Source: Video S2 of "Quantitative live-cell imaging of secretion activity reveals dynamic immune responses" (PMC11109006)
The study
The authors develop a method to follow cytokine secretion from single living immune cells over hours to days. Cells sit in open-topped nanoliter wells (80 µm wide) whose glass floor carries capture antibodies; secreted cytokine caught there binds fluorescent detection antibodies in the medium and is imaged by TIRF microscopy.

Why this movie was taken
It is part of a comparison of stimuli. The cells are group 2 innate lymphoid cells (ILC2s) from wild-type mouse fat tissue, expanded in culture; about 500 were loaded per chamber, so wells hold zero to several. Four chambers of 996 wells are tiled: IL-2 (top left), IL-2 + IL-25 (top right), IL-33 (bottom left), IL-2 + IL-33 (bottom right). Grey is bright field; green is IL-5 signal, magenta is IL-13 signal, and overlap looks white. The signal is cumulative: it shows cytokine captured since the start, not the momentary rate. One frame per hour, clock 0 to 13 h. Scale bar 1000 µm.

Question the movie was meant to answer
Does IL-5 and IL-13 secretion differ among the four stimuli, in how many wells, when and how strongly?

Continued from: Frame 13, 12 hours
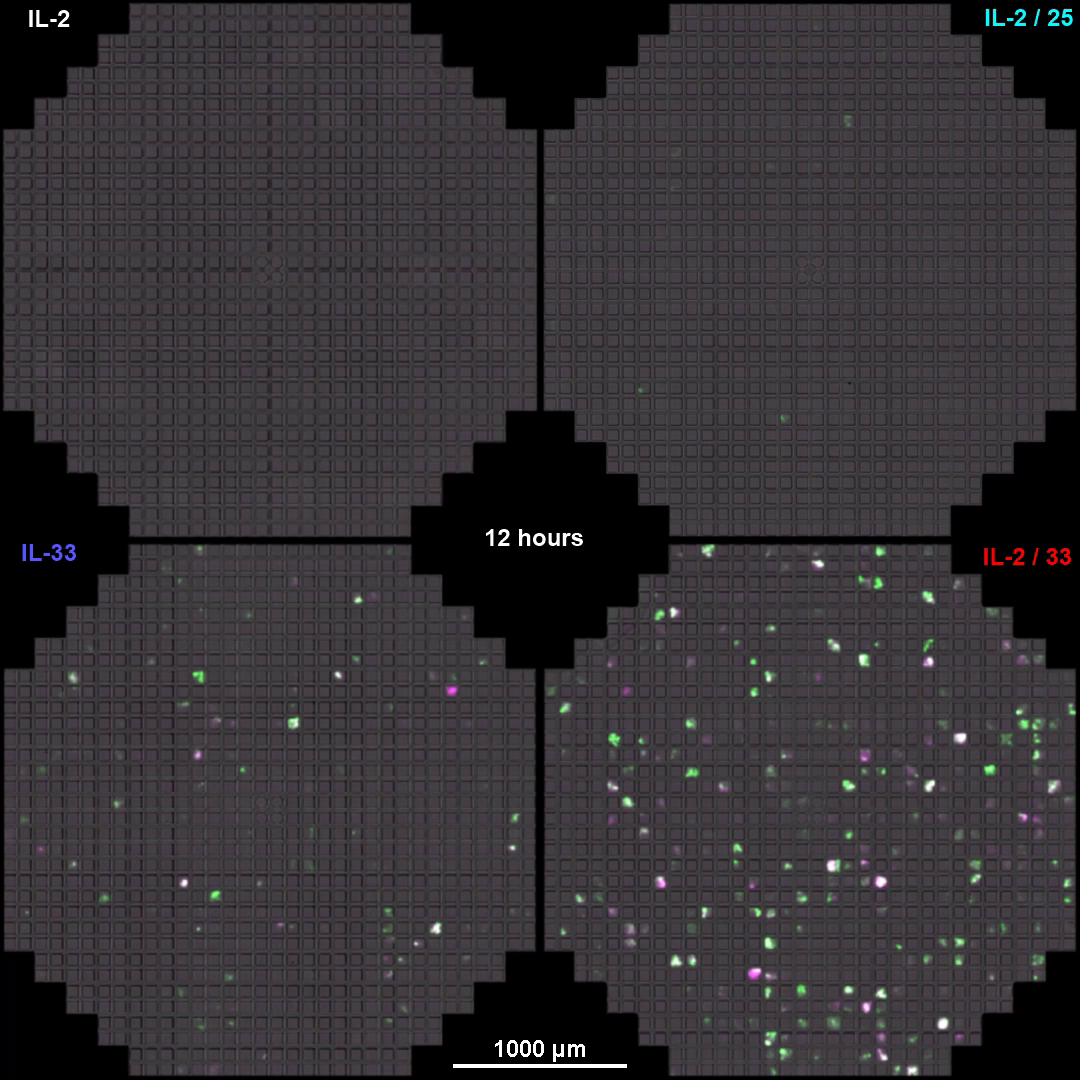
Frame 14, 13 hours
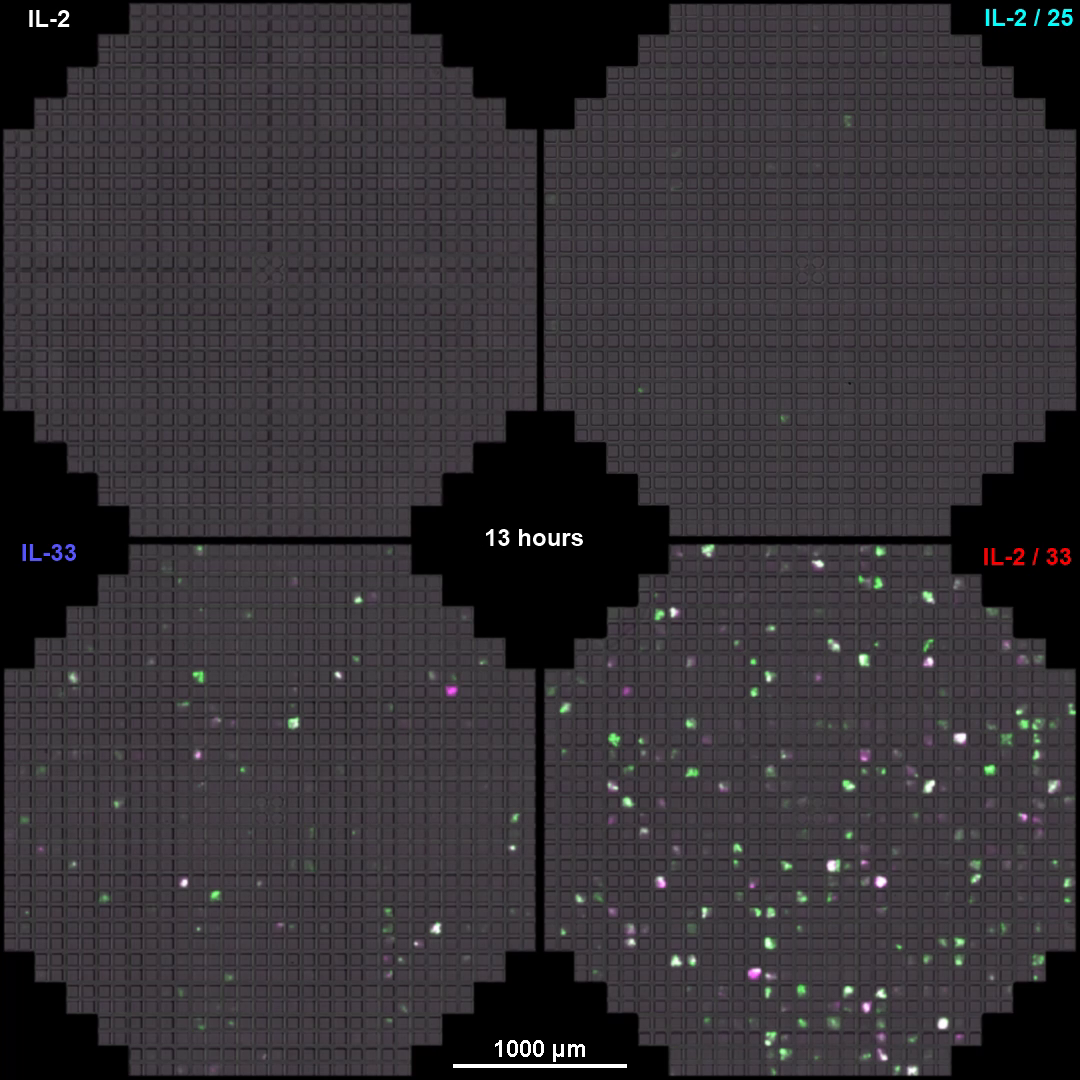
ILC2s given IL-2 + IL-33 are still releasing cytokine at the end: captured signal rises by nearly a tenth in the last hour, as fast as in the hours before. The release is concentrated, with about two thirds of established wells almost flat and some 25 wells supplying half the gain. One pale mixed well toward the lower-left edge of their chamber brightens clearly in both IL-5 and IL-13, several wells that began after 10 h strengthen, mainly in IL-5, and an older, bright mixed well that had been nearly flat has spread further across its floor, as a crawling cell would do, or a second cell switching on. An IL-13-leaning well higher on the left strengthens modestly, and a few faint wells cross into view.

With IL-33 alone, the strongly IL-13-dominant well shows little further gain, so its late burst has probably slowed, unless its capture sites or the display are saturated. IL-2 + IL-25 keeps its few weak IL-5 wells and IL-2 alone ends silent.

Over 13 h, then, IL-33 triggers early secretion, and IL-2 raises both the number of responders and their output, probably through STAT5 cooperating with ST2 signalling. Roughly 180-200 wells end positive with IL-2 + IL-33, about half of those expected to hold cells, against 60-70 with IL-33 alone; single wells differ in timing, amount and IL-5/IL-13 balance.

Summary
ILC2s convert alarm cytokines into secretion. In other work, IL-33 acts through ST2 and MyD88, IL-25 through IL-17RB and IL-2 through STAT5; cells then make and export IL-5 and IL-13, whose captured total is shown here. At 0 h no chamber shows cytokine. IL-33 starts release within about 1 h, with or without added IL-2. With IL-2 + IL-33, positive wells rise from roughly 40 at 1 h to about 100 at 3 h, 130 at 5 h, 150 at 7 h and 200 at 13 h. Recruitment slows after 3 h, but captured cytokine keeps rising at a nearly constant pace to the end, and about 40% of the final signal arrives after 7 h, so there is no plateau. IL-33 alone ends with about 70 wells, typically half as strong. IL-2 + IL-25 gives only about four weak, mainly IL-5 wells, mostly visible from 2-3 h, and IL-2 alone none. Individual wells differ in onset, output and cytokine balance, probably through receptor level and transcript state.

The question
Secretion differs strongly among stimuli. IL-2 + IL-33 gives the most positive wells, the strongest signal and the fastest rise; IL-33 alone is intermediate, IL-2 + IL-25 is near background, and IL-2 alone is silent. The order is visible by 3 h and holds to 13 h. If loading was random, about half of occupied wells respond to IL-2 + IL-33 and under a fifth to IL-33 alone. IL-5-dominant, IL-13-dominant and mixed wells occur in both IL-33 chambers. The ranking and timing are clear, but strength and responding fraction only partly: occupancy cannot be seen, the brightest wells reach display saturation, and there is one chamber per condition. Low IL-17RB cannot be told from weak signalling; in other work, cultured fat ILC2s did not respond to IL-25 alone, and IL-2 boosted their IL-33 response only after they were rested without IL-2 (PMC7044202), so culture history may shape both results.

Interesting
1. Cytokine bias is stable in some wells but shifts in others. With IL-2 + IL-33, some wells stay IL-13-dominant from 3 to 13 h, while another goes from pale and IL-13-leaning at 5 h to strongly mixed by 9-10 h. Late starters show no consistent preference for IL-13. *Il5* and *Il13* may be controlled partly separately. Confidence is moderate, because wells may hold several cells; test confirmed single cells with dual reporters or mRNA FISH.

2. The population releases steadily while many individual wells slow. Strong IL-5 wells gain about a third from 3 to 5 h but under a tenth per two hours by the end, and most flat wells are below display saturation; staggered starters keep the total rising. Few wells clearly stop and resume, so slowing fits better than repeated bursts. The same study's single-cell movie shows a mouse ILC2 crawling and laying separate IL-5 deposits for about 17 h at a varying rate, so a flat patch need not mean a silent cell. Confidence is moderate; calibrate capture capacity and restimulate slowed cells.

3. Late gains may look grouped near one edge of the IL-2 + IL-33 chamber, but across the chamber they neighbour one another no more than chance predicts. This gives no support for signals passing between wells and fits cells starting independently. Confidence is moderate, because a small local group could be missed; repeat with known occupancy.

